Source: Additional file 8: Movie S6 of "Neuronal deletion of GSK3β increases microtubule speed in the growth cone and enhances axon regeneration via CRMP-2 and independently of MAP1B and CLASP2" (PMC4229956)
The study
The authors use mouse genetic models with different GSK3β activity, and mutant forms of GSK3β substrates, to ask what this kinase does in microtubule behaviour and axon growth of dorsal root ganglion (DRG) neurons.

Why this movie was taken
It is an extended recording, made to follow microtubules and the axon end together. Cultured DRG neurons from adult mice express EB3-mCherry (full-length EB3, shown in grey), which binds the plus ends of polymerizing microtubules; moving bright spots are EB3 comets. Three panels, left to right: wt/wt (cre+ control with normal GSK3β); lox/lox (GSK3β deleted in cre+ neurons); lox/lox+T/D-CRMP2 (GSK3β deleted, plus CRMP-2 with Thr514 changed to Asp to mimic phosphorylation at a GSK3β site). Each panel shows an axon and its growth cone. Spinning disk confocal, one frame per 5 s, total 1,150 s, played at 75x. Scale bar 5 µm.

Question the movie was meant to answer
How do EB3 signal and the position and shape of the axon end change over time in each condition, and do the three conditions differ?

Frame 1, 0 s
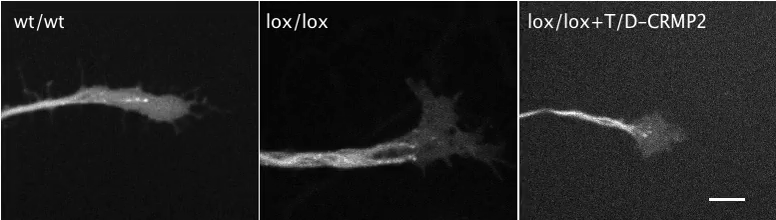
Each panel shows the end of an adult sensory axon in culture, where a microtubule-filled shaft meets an actin-rich growth cone. In axons, most microtubules point plus end outward. EB3 binds the newly added tubulin at growing plus ends, so a comet reports polymerization, while overexpressed full-length EB3 can also coat the lattice and fill the cytoplasm. Microtubules pushing into the cone normally meet retrograde actin flow; those that persist can help consolidate it into new shaft. GSK3β tunes this by phosphorylating microtubule-binding proteins, including CRMP-2, which binds tubulin and supports axon elongation less well when phosphorylated [PMC7325199]. T/D-CRMP2 therefore asks whether mimicking that phosphorylation counteracts GSK3β loss.

At the start, the control axon ends in a slender, tapering cone with short filopodia, and a few bright EB3 spots line up along its axis behind the tip. The GSK3β-deleted axon has a broad, branched cone, already with a small round EB3-free hole; its thick EB3-rich shaft splits into two strands, probably microtubule bundles, that end in bright spots at the cone's base, leaving the periphery with only diffuse EB3. The T/D-CRMP2 axon is thin, with spots near the neck of a small, fan-shaped cone. A single frame cannot show growth, and differing expression prevents comparing EB3 brightness between neurons.

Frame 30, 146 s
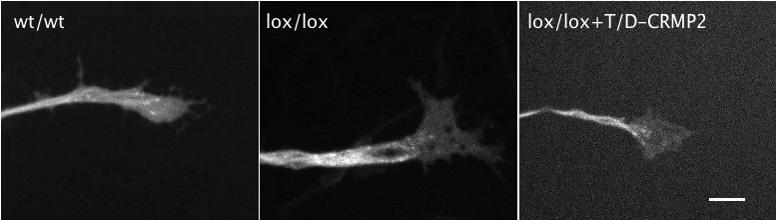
None of the three axons has yet advanced decisively, but microtubules have begun to enter the T/D-CRMP2 cone. Its fan spreads, its front extends about 1.5 µm after some reshaping, and from about 105 s a row of EB3 spots curves from the neck into one side lobe, lying well inside it by 126-146 s, while other spots creep toward the centre. Plus ends are therefore probably exploring the cone while its edge protrudes.

In the control, filopodia turn over around a nearly stationary tip and one lengthens from the axon behind the cone, while EB3 spots, initially lined up behind the tip, move outward and now reach the cone body.

The GSK3β-deleted axon changes most in its shaft. EB3 signal along it rises by about 40% while its width barely changes and the gap between its two strands persists; the control shaft stays level. This suggests denser microtubules or more EB3 on the lattice, though a focus shift could contribute. Spots still gather at the cone's base, with a few entering it; the periphery remains EB3-poor, although its front creeps about 1 µm outward. Late on, faint veils emerge from both sides of the shaft, probably local actin protrusions.

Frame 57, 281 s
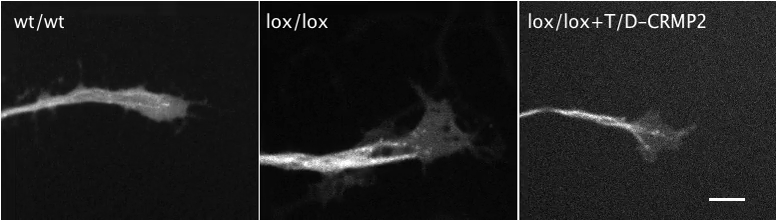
The GSK3β-deleted cone pulls back its leading membrane by about 3 µm, mostly between 150 and 250 s, while protrusion shifts to the shaft behind it. Faint veils on both flanks widen and ruffle, one spreading to roughly 20 µm², and the cone becomes more compact as its front branches withdraw. The shaft bows by about 0.8 µm toward this larger veil. The veils are probably actin-driven and carry no obvious EB3 strands. The bundles remain split around the same gap, and most EB3 still stops at the cone's base, so microtubules hold their place while membrane ahead of them is lost.

In the T/D-CRMP2 cone, microtubule entry continues along two routes. The row in the side lobe reaches nearly to its tip by about 186-211 s and persists, while spots in the centre move about 1.5 µm deeper by 271 s. Meanwhile the fan thins into narrower lobes and a pointed process that extends about 2 µm by 211 s and then shortens, leaving little net advance.

The control tip barely moves. Its long filopodium behind the cone shortens, while changing EB3 spots and linear tracks reach the cone body, so polymerization continues without elongation.

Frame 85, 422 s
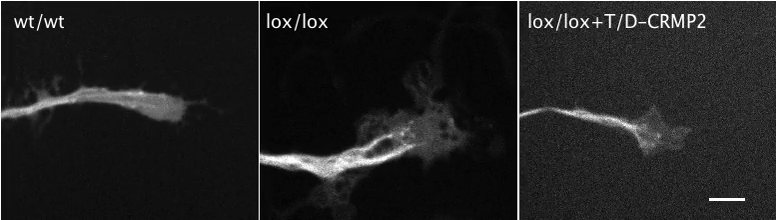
The GSK3β-deleted axon is now deforming its microtubule-rich shaft, still without advancing. The gentle bow toward one flank sharpens from about 326 s into a kink where the large ruffling veil on that side joins the shaft, displacing it by about 1.1 µm, while the two EB3-rich strands bow around a rounder gap. Because the bundles bend as continuous strands, they are probably being pulled by veil adhesion and actomyosin, or buckling under compression along the axon; the movie cannot separate these. Both veils persist and become lacy, and the cone's pointed side process gives way to a thin, ruffling lobe. None of these protrusions shows obvious EB3 strands, so actin still appears to lead.

The control now shows the deepest microtubule entry: an EB3 strand crosses the whole cone body and reaches its tip at about 286-336 s, then fades. The tip does not move, so a microtubule arriving at the front is not enough to extend it here. Short filopodia multiply farther back on the shaft.

In the T/D-CRMP2 cone, the EB3 row in the side lobe persists, and at about 310-345 s one spot runs some 3 µm through the centre to within about 2 µm of the front before vanishing. Several spots remain scattered in the cone at 422 s. This entry has not consolidated into shaft; the cone broadens into short lobes, its front nearly stationary.

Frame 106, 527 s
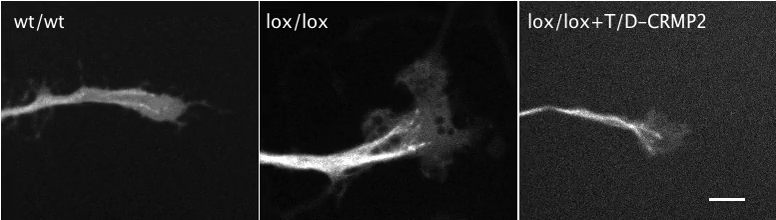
The GSK3β-deleted axon begins to release its kink, while its microtubule strands splay farther into a widening cone. The veil on the kinked flank shrinks from about 430 s and collapses into thin processes by about 507 s; the bend starts to relax slightly later and has lost about a third of its displacement by 527 s. This order favours, without proving, that veil adhesion and contraction had been pulling the shaft sideways. The strands fan into a V, and EB3 spots at their ends move beyond the cone's base. Straightening could carry these ends forward, so not all of the shift need be polymerization. The thin ruffling lobe meanwhile broadens into a sheet continuous with the cone, spreading it sideways; most of this sheet still lacks EB3 strands, so actin probably still leads.

In the T/D-CRMP2 cone, the EB3 strand along the side lobe persists and reaches nearly to the lobe's tip by about 457-502 s. Spots in the centre line up into a second strand by 492-527 s, so the neck now forks into two diverging strands. Its front stays put.

The control tip also holds, with spots still changing along two tracks into the cone body.

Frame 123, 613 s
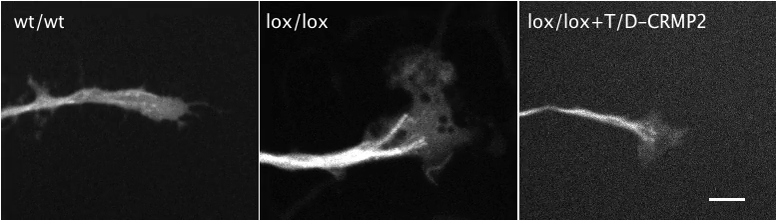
The GSK3β-deleted axon is tidying its splayed microtubules into narrower bundles rather than extending them, as its shaft recovers most of its straightness. At first the two arms of the V fray into scattered EB3 spots; by 613 s the arm nearer the spreading sheet has become a single straight, sharply ended rod, and the shaft behind the fork looks more compact. Both ends stay about where they were, so bundling or loss of stray plus ends explains this better than net growth, although a focus shift could sharpen the strands. Both flanking veils shrink, probably as actin protrusion there subsides, and the shaft's sideways displacement falls from about 0.8 to 0.3 µm along with them. A new round EB3-free hole, about 1.3 µm wide, opens between this arm and the sheet by about 600 s, possibly a fluid-filled vacuole. The cone's distal sheet still ruffles and a thin hooked process appears on its opposite edge, neither with EB3 strands.

In the T/D-CRMP2 cone, the two EB3 strands shorten to spots near the neck while the side lobe lengthens by about 1 µm without them, so microtubule entry is again transient.

The control tip still holds; spots continue along its tracks while filopodia on the shaft remodel.

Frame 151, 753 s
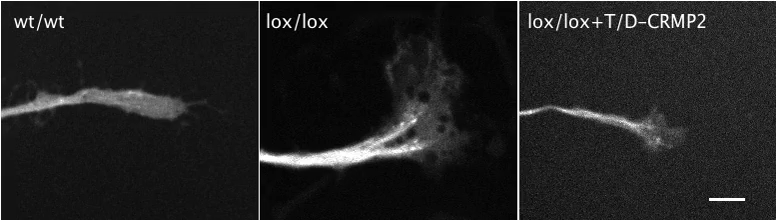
The GSK3β-deleted axon reopens one of its microtubule arms and feeds it slightly deeper into the cone, so the tidy rod at 613 s was a passing state, not lasting bundling. From 638 s the arm nearer the sheet frays into EB3 spots. By 728-753 s it has become a broader set of strands, with ends and scattered spots about 1 µm farther into the cone, while small EB3-free holes in the cone stay put. Local polymerization or sliding of microtubules therefore fits better than forward movement of the whole cone; the other arm ends about where it did. Cytoplasm fills the angle between shaft and sheet, and the shaft veils almost vanish. The sheet ruffles and spreads outward, still without clear EB3 strands, while the ruffling lobe on the opposite edge comes and goes.

In the T/D-CRMP2 axon, the side lobe withdraws by 658 s while an EB3 spot runs about 1.5 µm into the cone at 640-675 s. Spots scatter more widely at 708-728 s, and the brightest gather on one flank of the cone by 748-753 s. Plus ends thus re-enter within a minute of the earlier withdrawal, but the front does not advance.

The control tip still holds, with EB3 spots becoming less distinct, perhaps partly through focus.

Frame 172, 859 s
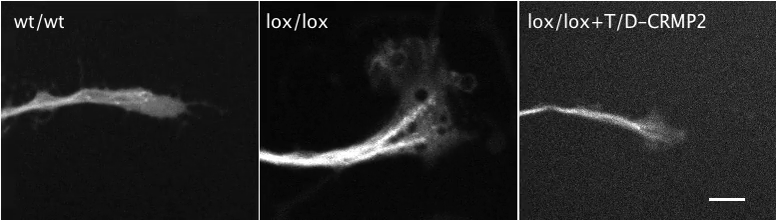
The GSK3β-deleted axon now turns its frayed microtubule arm into a narrower bundle that reaches deeper into the cone, toward the base of the ruffling sheet. Its scattered EB3 spots become a continuous strand by 824 s, and spots run past the largest EB3-free hole by 844 s. The bundled part ends about 2-3 µm farther forward than at 753 s, though stray spots had already led it, so net plus-end advance is smaller. The holes do not move forward, so polymerization or sliding, followed by bundling, again fits better than cone movement. The other arm frays and re-forms without clear gain.

Actin-rich membrane does not follow: the sheet swings shaftward until about 803 s, then folds into a compact ruffle. On its other side, a thin process loops at about 788 s and rounds into a closed, bright-rimmed ring by 839-859 s, as a closing macropinocytic cup might, though a folded membrane loop would look the same. Neither contains clear EB3 strands.

In the T/D-CRMP2 cone, the flank spots extend into a fork, one strand reaching past mid-cone at 798-819 s; by 859 s its two arms lie closer together and fade into diffuse EB3, with no frontal advance. The control's axial EB3 tracks sharpen again, supporting focus as part of their earlier fading; its tip still holds.

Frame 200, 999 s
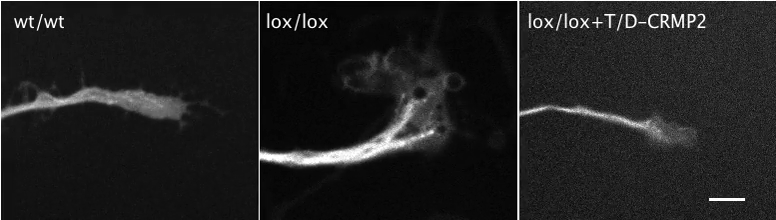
The GSK3β-deleted axon trades reach between its two microtubule arms, redirecting them without elongating. The arm nearer the sheet briefly extends past the largest EB3-free hole at 884 s, then loses this frayed end by 904-929 s, so its gain was transient. It then bends toward the sheet and sends a short spur to its base, while the sheet spreads about 3 µm shaftward, mostly by 929 s. Traction transmitted through actin could bend the bundle, but depolymerization of its outer strands and regrowth along a new path would look similar. The other arm gains just over 1 µm by 999 s. A small hole at its end closes by 929 s, before this extension, possibly clearing its way. The sheet itself still lacks clear EB3 strands.

The T/D-CRMP2 cone compacts its side lobes and pushes its front forward about 1.5 µm, mostly after 929 s. Before this push, EB3 spots already run down the cone's axis, about 1.5 µm deeper at 919 s than at 859 s; behind the advancing edge EB3 then becomes diffuse by 999 s. Microtubule entry thus precedes protrusion here, which allows, but does not show, that it supports it. In the control, EB3 spots spread more widely through a blunter cone and shaft filopodia curl, but the tip holds.

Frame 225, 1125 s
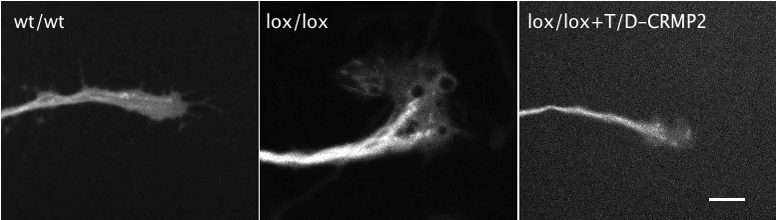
The GSK3β-deleted axon abandons the new path toward its ruffling sheet and re-forms a straight microtubule arm toward the large EB3-free hole, so the redirection noted at 999 s was temporary. The arm loses its spur by 1040 s, thins to a narrow strand touching the hole at 1050 s, frays into EB3 spots with a split end at the hole's edge by 1080-1085 s, then narrows into a single bundle by 1125 s. This repeats the earlier fray-then-bundle sequence, probably through plus-end turnover and re-bundling. The other arm changes from a sharp rod into looser, spotted strands without clear gain. The sheet folds into a compact ruffle, then opens into ribbed folds, probably actin-driven.

In the T/D-CRMP2 cone, EB3 extends almost to the front by 1055-1065 s, shrinks back about 2 µm to mid-cone by 1100 s, and pushes out again as a bright-ended strand at 1105-1110 s before becoming diffuse; side lobes come and go. The control's EB3 tracks sharpen nearly to its tip. Neither front advances: polymerization continues without being converted into elongation here.

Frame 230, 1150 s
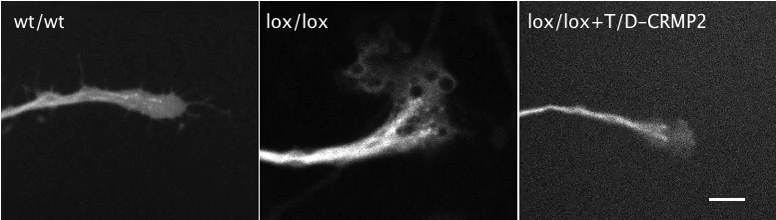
The GSK3β-deleted axon ends the recording with actin-rich membrane still remodelling around microtubules that hold their place. The sheet's ribbed folds resolve into ring-like ruffles by 1145 s, while a faint veil spreads from its outer edge, probably through actin-driven protrusion. The neighbouring microtubule arm stays against the large hole; a few EB3 spots leave its flank from 1140 s, and its end loosens again by 1150 s. The other arm remains spotted without clear gain.

In the T/D-CRMP2 cone, diffuse EB3 gathers into two short strands by 1140-1150 s, while the fan rounds out with little frontal gain. The control tip holds.

Over the whole recording, EB3 signal kept changing in all three axons without sustained elongation: the control tip stayed within about 0.5 µm, the T/D-CRMP2 front gained about 1.5 µm, and the front of the GSK3β-deleted cone ended about 3-5 µm behind its start even as its microtubules moved deeper. The GSK3β-deleted axon had the broadest, most splayed microtubules; the T/D-CRMP2 axon was slimmer, with transient forks. That fits T/D-CRMP2 partly counteracting GSK3β loss, but one axon per condition cannot establish it.

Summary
In a regenerating sensory axon, an actin-rich growth cone explores while microtubules extend from the shaft; lasting advance needs them to persist there and consolidate new shaft. EB3 marks growing plus ends, and here also strands that probably reflect lattice binding. Over 1,150 s, all three axons remodelled without sustained elongation. The control held its slender tip within about 0.5 µm while EB3 spots ran along axial tracks, one strand reaching the very tip (286-336 s) without moving it. The GSK3β-deleted axon reorganized most. Its cone front withdrew about 3 µm by 281 s and ended 3-5 µm behind its start. Its shaft bowed toward a growing veil, kinked (326-422 s), then straightened (about 450-650 s) as its microtubules splayed into a V. The arms cycled between frayed and narrow states (613-1150 s), the one nearer the side sheet ending about 3 µm deeper in the cone. In the T/D-CRMP2 axon, EB3 strands repeatedly entered and partly left a small, reshaping cone (from 105 s; 527, 798, 1065 s), whose front gained about 1.5 µm overall.

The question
The movie answers this partly. The three axons clearly differ in organization: the control kept a compact cone with axial EB3 tracks (0-1150 s); the GSK3β-deleted axon had thick, splayed, bending bundles and a broad cone (0, 422, 613, 999 s); the T/D-CRMP2 axon stayed slim, with transient forks (146, 527, 798, 1150 s). They do not differ in sustained advance. By contrast, in a companion movie a GSK3β(+/-) axon advanced about 5 µm in 645 s, so the lack of growth here need not represent reduced GSK3β activity. The slimmer T/D-CRMP2 axon fits partial reversal of GSK3β loss, and a second set of neurons in another companion movie also shows a splayed GSK3β-deleted cone and a slim T/D-CRMP2 one. Yet a wild-type axon in the GSK3β(+/-) movie carries bowed, looping bundles too, so so few axons cannot separate genotype from cell-to-cell variation, expression level or imaging stress. The clearest control comets advanced at about 2-3 µm/min, slower than the roughly 5 µm/min reported for cultured adult neurons [PMC12876149]; comets in the three axons could not be followed reliably enough at 5 s intervals to compare speeds. EB3 brightness cannot be compared between neurons.

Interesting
1. The GSK3β-deleted axon's microtubule arms repeatedly fray into spots and then narrow into bundles (753-859 and 1040-1125 s). This could be exploration by plus ends followed by capture and bundling. Confidence in the pattern is moderate and in the mechanism low, because focus contributes. Faster volumetric imaging of EB3 with labelled tubulin, with and without low-dose nocodazole, would test it.

2. A ruffling flank veil and the shaft's sideways bend rise together from about 100 s, the kink peaks near 427 s at about 1.1 µm, and the veil's collapse slightly leads straightening. Veil traction may bend microtubule bundles, but bending starts no later than the veil, so buckling, or a veil growing where the shaft already bends, remains possible. Confidence is moderate for the timing and low for the cause. Laser-cutting the veil, local myosin II inhibition or traction-force imaging could separate these.

3. Round EB3-free holes are present in the GSK3β-deleted cone from the start, a larger one opens by about 600 s, and a looped process closes into a bright-rimmed ring at 788-859 s. They could be macropinosomes, vacuoles from stress, or gaps in a thin sheet. Growth-cone ruffles are sites of membrane retrieval [PMC3337222], and GSK3 inhibitors increase macropinocytosis in carcinoma cells [PMC11139033], so a link to GSK3β loss is worth testing. Confidence that they are real is high, but their identity is unknown. Fluid-phase dextran, a membrane dye and reduced illumination would distinguish them.

